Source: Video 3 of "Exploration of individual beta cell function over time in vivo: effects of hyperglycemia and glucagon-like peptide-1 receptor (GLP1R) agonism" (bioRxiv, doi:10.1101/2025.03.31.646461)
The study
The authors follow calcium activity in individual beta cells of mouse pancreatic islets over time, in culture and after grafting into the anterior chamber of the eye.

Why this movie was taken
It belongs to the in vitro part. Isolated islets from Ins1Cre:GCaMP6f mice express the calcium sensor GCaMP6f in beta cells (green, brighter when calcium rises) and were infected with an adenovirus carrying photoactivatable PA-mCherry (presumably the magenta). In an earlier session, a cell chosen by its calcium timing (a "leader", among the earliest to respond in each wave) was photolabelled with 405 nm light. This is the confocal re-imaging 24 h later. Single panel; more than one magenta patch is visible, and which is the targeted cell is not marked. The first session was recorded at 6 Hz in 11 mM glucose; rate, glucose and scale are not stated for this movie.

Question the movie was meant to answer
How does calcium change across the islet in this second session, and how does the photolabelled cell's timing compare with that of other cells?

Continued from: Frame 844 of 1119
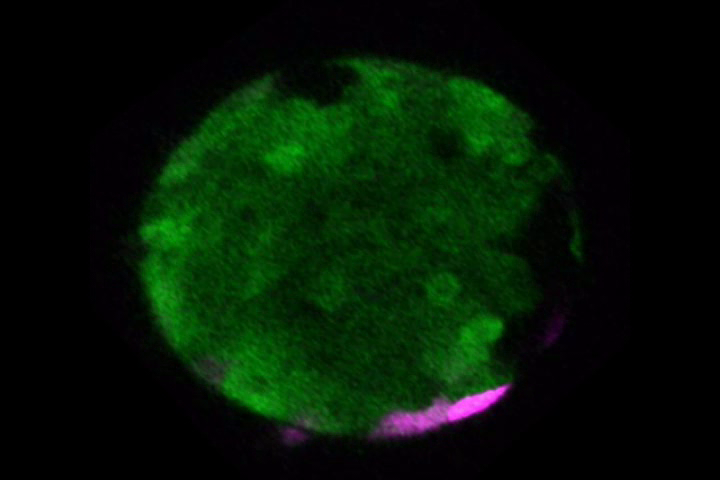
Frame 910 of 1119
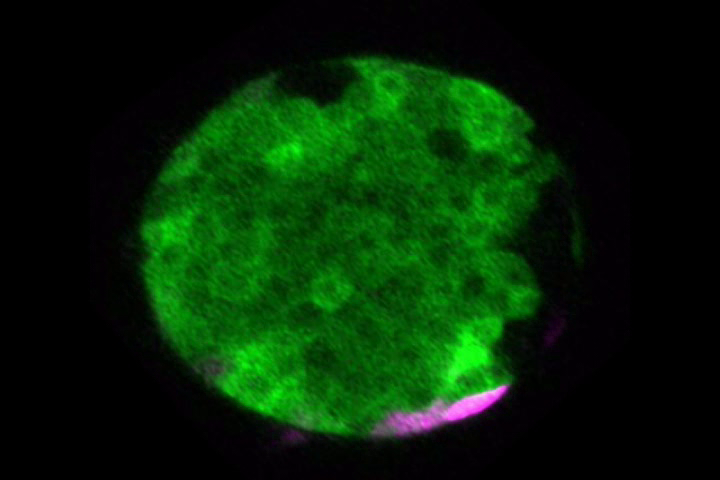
The beta cells fire throughout this stretch, with pulses at frames 847, 861, 887, 897 and 909 to 910 and a faint one near frame 875. At 0.64 s per frame the gaps are mostly 6 to 9 seconds. Frame 861 is one of the strongest pulses so far: mean GCaMP6f signal nearly doubles, every region joins, and all is near baseline two frames later. Coupling through gap junctions clearly still spans the section.

The sampled balance keeps alternating. At frames 847 and 909 the core and the cluster beside the PA-mCherry-bright profile are high, with dark nuclei sharply outlined, while the opposite rim, its small cell and the rim beside the round cell are low. At frames 887 and 897 those rims are high and the cluster is lower. By frame 910 the rims appear to have joined, as expected if frame 909 caught a wave spreading outward from the core and cluster.

At frame 909 the weaker PA-mCherry patch is about 60 percent raised and the bright profile about 40 percent, above the opposite rim at about a quarter but below the cluster and core. The labelled tissue therefore sits with the earlier side without being first, and light from the cluster may contribute.

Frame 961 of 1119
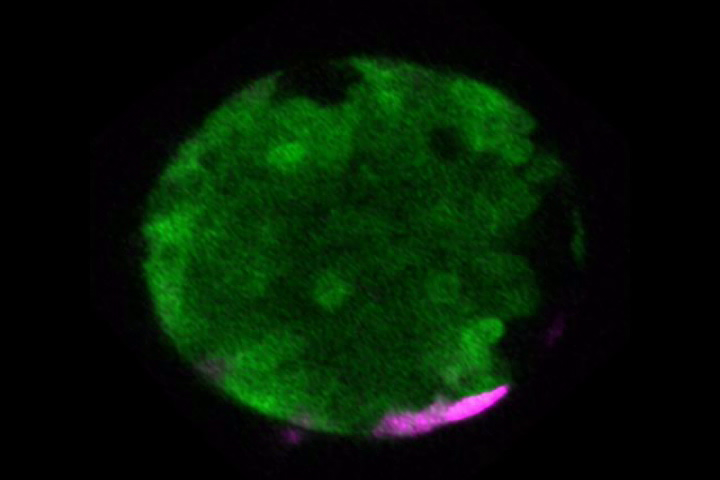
The beta cells fire small pulses near frames 923 and 929 and a core- and cluster-weighted one at frame 939, then enter a third long calcium rise whose course can be followed. The islet is at baseline at frame 947. At frame 949 the core, the central cell and the notch tissue are at their maxima, while the opposite rim and the rim beside the round cell are at about three quarters and the lobes a little lower. At frame 951 the rims, lobes and cluster peak as the core is already falling to 60 percent, and at frame 953 the core is low while the opposite rim is still at its peak.

The strongly peripheral pattern of frame 953 is therefore the late phase of a wave that reached the core first, not a pulse that failed to recruit it. Core cells rise and fall about one sample ahead, a little over a second at 0.64 s per frame.

The central cell then stands alone at frame 957 and is nearly recovered by frame 961, showing its slow calcium recovery again.

The bright PA-mCherry profile is about two thirds raised at frame 949 and peaks at frame 951, and the weaker patch follows the same course. The labelled tissue thus rises with the rims and does not lead here.

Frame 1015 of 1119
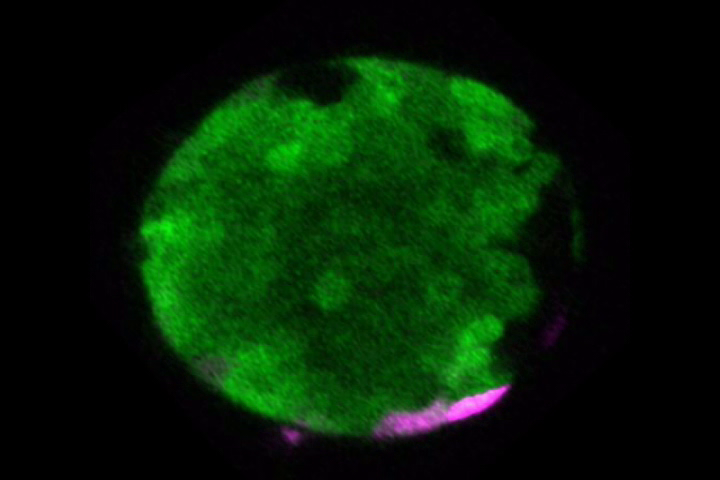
The beta cells fire weak pulses near frames 975 and 989, then three in close succession at frames 997, 1005 to 1006 and 1015. Calcium returns to baseline between the first two, at frames 1001 to 1003, so these are separate pulses 5 to 6 seconds apart at 0.64 s per frame and not one prolonged rise. The network re-fires soon after each repolarization.

The pulses are sampled with different balance. At frame 997 the notch tissue is at its maximum, the opposite rim and its small cell are strong, and the core is also well up while the cluster beside the PA-mCherry-bright profile is about half raised. At frame 1005 the core and cluster are high and the opposite rim is lower. Frame 1015 is weaker and nearly even across the section. Comparing frames 997 and 1005 therefore says nothing about inward or outward spread, because they belong to different waves.

The labelled profile and its weaker neighbour are about half raised or less at frames 997 and 1005, in step with the tissue around them. They rise a little at frame 1015. Their onset falls between samples, so an early or late place cannot be assigned.

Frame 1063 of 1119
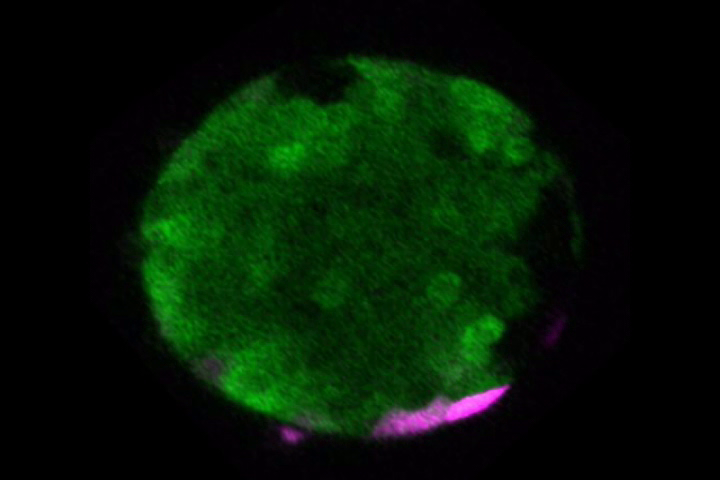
The beta cells continue with lower pulses, near frames 1027, 1037, 1047 and 1057, and reach baseline between them. The spacing is a regular 10 to 12 frames, 6 to 8 seconds at 0.64 s per frame, so the preceding strong pulses left no long silence.

Frame 1027 is modest but even: cluster, core and rims all rise to about a third of their range, and the small opposite-rim cell to half. Frame 1047 is weighted to the small opposite-rim cell, the opposite rim and the notch tissue, with the core and cluster each below a fifth. The smaller sizes could mean weaker recruitment after the strong pulses, or simply that these samples fell on the flanks of brief events.

The labelled profile and the weaker patch rise to about a third of their range at frame 1027, with their neighbours, and hardly at frame 1047. They show no lead. The central cell and the core ring cell change in clarity between pulses as focus shifts slightly, so their resting prominence should be discounted.

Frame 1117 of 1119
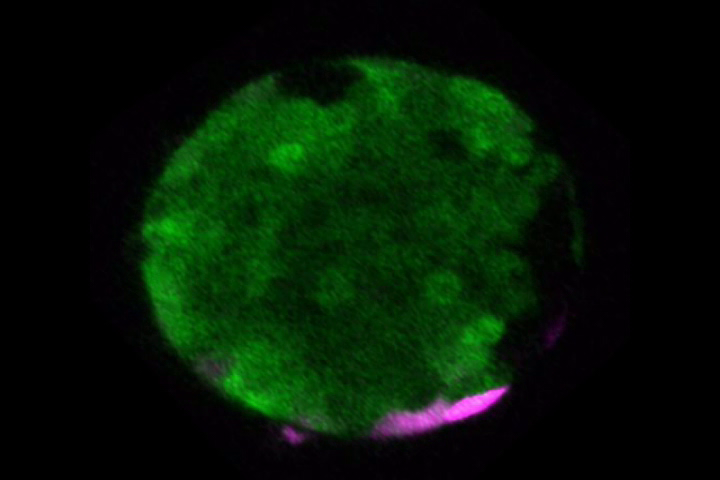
The beta cells stay rhythmically active to the end, with pulses near frames 1067, 1079, 1091, 1097 and 1108 to 1109, and are near baseline at frame 1117. At 0.64 s per frame the gaps are about 4 to 8 seconds.

Frame 1097 is the strongest. The core, central cell and notch tissue are at their maxima and the cluster beside the PA-mCherry-bright profile is close to its own, while the opposite rim is only about a quarter raised. Two frames later the islet is near baseline. This again looks like a wave caught while the core and cluster are up and the opposite rim is not yet, or only weakly, recruited. Frame 1079 is more even, with the small opposite-rim cell prominent, and frames 1108 to 1109 show a modest rise in which the core clearly joins.

At frame 1097 the weaker PA-mCherry patch is nearly four fifths raised and the bright profile half raised, both above the opposite rim. The labelled tissue thus rises with the core and cluster side, though light from the cluster may add to it and no sampled frame shows it first.

The islet remains active and coupled at the end, with pulses too brief for these samples to rank individual early cells.

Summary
Beta cells couple glucose metabolism to insulin release: K-ATP channels close, the membrane depolarizes and calcium enters through voltage-gated channels. Gap junctions share depolarization between neighbours, as known from other work. Here GCaMP6f reports brief calcium pulses in a steady rhythm from start to end: at least 109, about one per 10 frames, each usually over within two to four frames. The first-session movie's clock gives 0.64 s per frame. If that holds here, the movie lasts about 12 minutes with a pulse every 6 to 7 seconds, close to fast oscillations reported in mouse islets [PMC8021717].

Many pulses are islet-wide (frames 31, 57, 135, 243, 357, 657, 861). Others are sampled with the core and the cluster beside the PA-mCherry-bright profile high and the opposite rim low (frames 201, 419, 577, 709, 771, 909), or with the rims higher (frames 209, 759, 1047). Three longer rises (frames 311 to 317, 503 to 511, 949 to 957) show waves crossing the section in about one or two seconds. Pulse spacing lengthens from about 9 frames early to 12 or 13 around frames 840 to 980, then returns to about 10.

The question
The first half is answered: calcium rises in frequent, brief, gap-junction-coupled waves. The second half is answered only in part. The targeted cell is unmarked, but the study's photolabelling movie tags a flattened crescent and neighbours at the islet edge, so the bright profile and weaker patch are the best candidates. Both respond to pulses, by roughly 25 to 40 percent in larger ones, though glow from neighbours may contribute. In the wave at frame 503 they are 64 and 73 percent raised while the far rims are below 15 percent; the core and cluster are higher still. At frame 311 the weaker patch is among the early tissue and the bright profile is not, and at frame 949 both trail the core. They are often early relative to the far rims but never visibly first. Samples two frames apart are too coarse for these pulses, so whether the leader kept its role stays open; full-rate traces of the marked cell would test it.

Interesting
First, the changing regional balance may be largely phase. Core- and cluster-weighted samples follow a quiet sample, and the opposite rim keeps proportionally more signal afterwards than the core, as if it fires later. The waves at frames 503 and 949 show this order directly; frame 311 differs, with the opposite rim early. Confidence is moderate, because one section can hide the origin and leaders elsewhere lie at the periphery and shift over time [PMC11820133]. Fast volumetric imaging would test it.

Second, one central cell recovers last after every long rise (frames 316, 511, 957), several seconds after its neighbours. Slow calcium clearance or weak coupling could cause this. Confidence in the delay is high, in the cause low; imaging ER calcium and blocking SERCA in turn would help.

Third, three rises last several times longer than the usual pulse, and calcium dips slightly afterwards in some core cells. Longer burst firing with stronger potassium-current feedback is a guess; voltage imaging would test it.

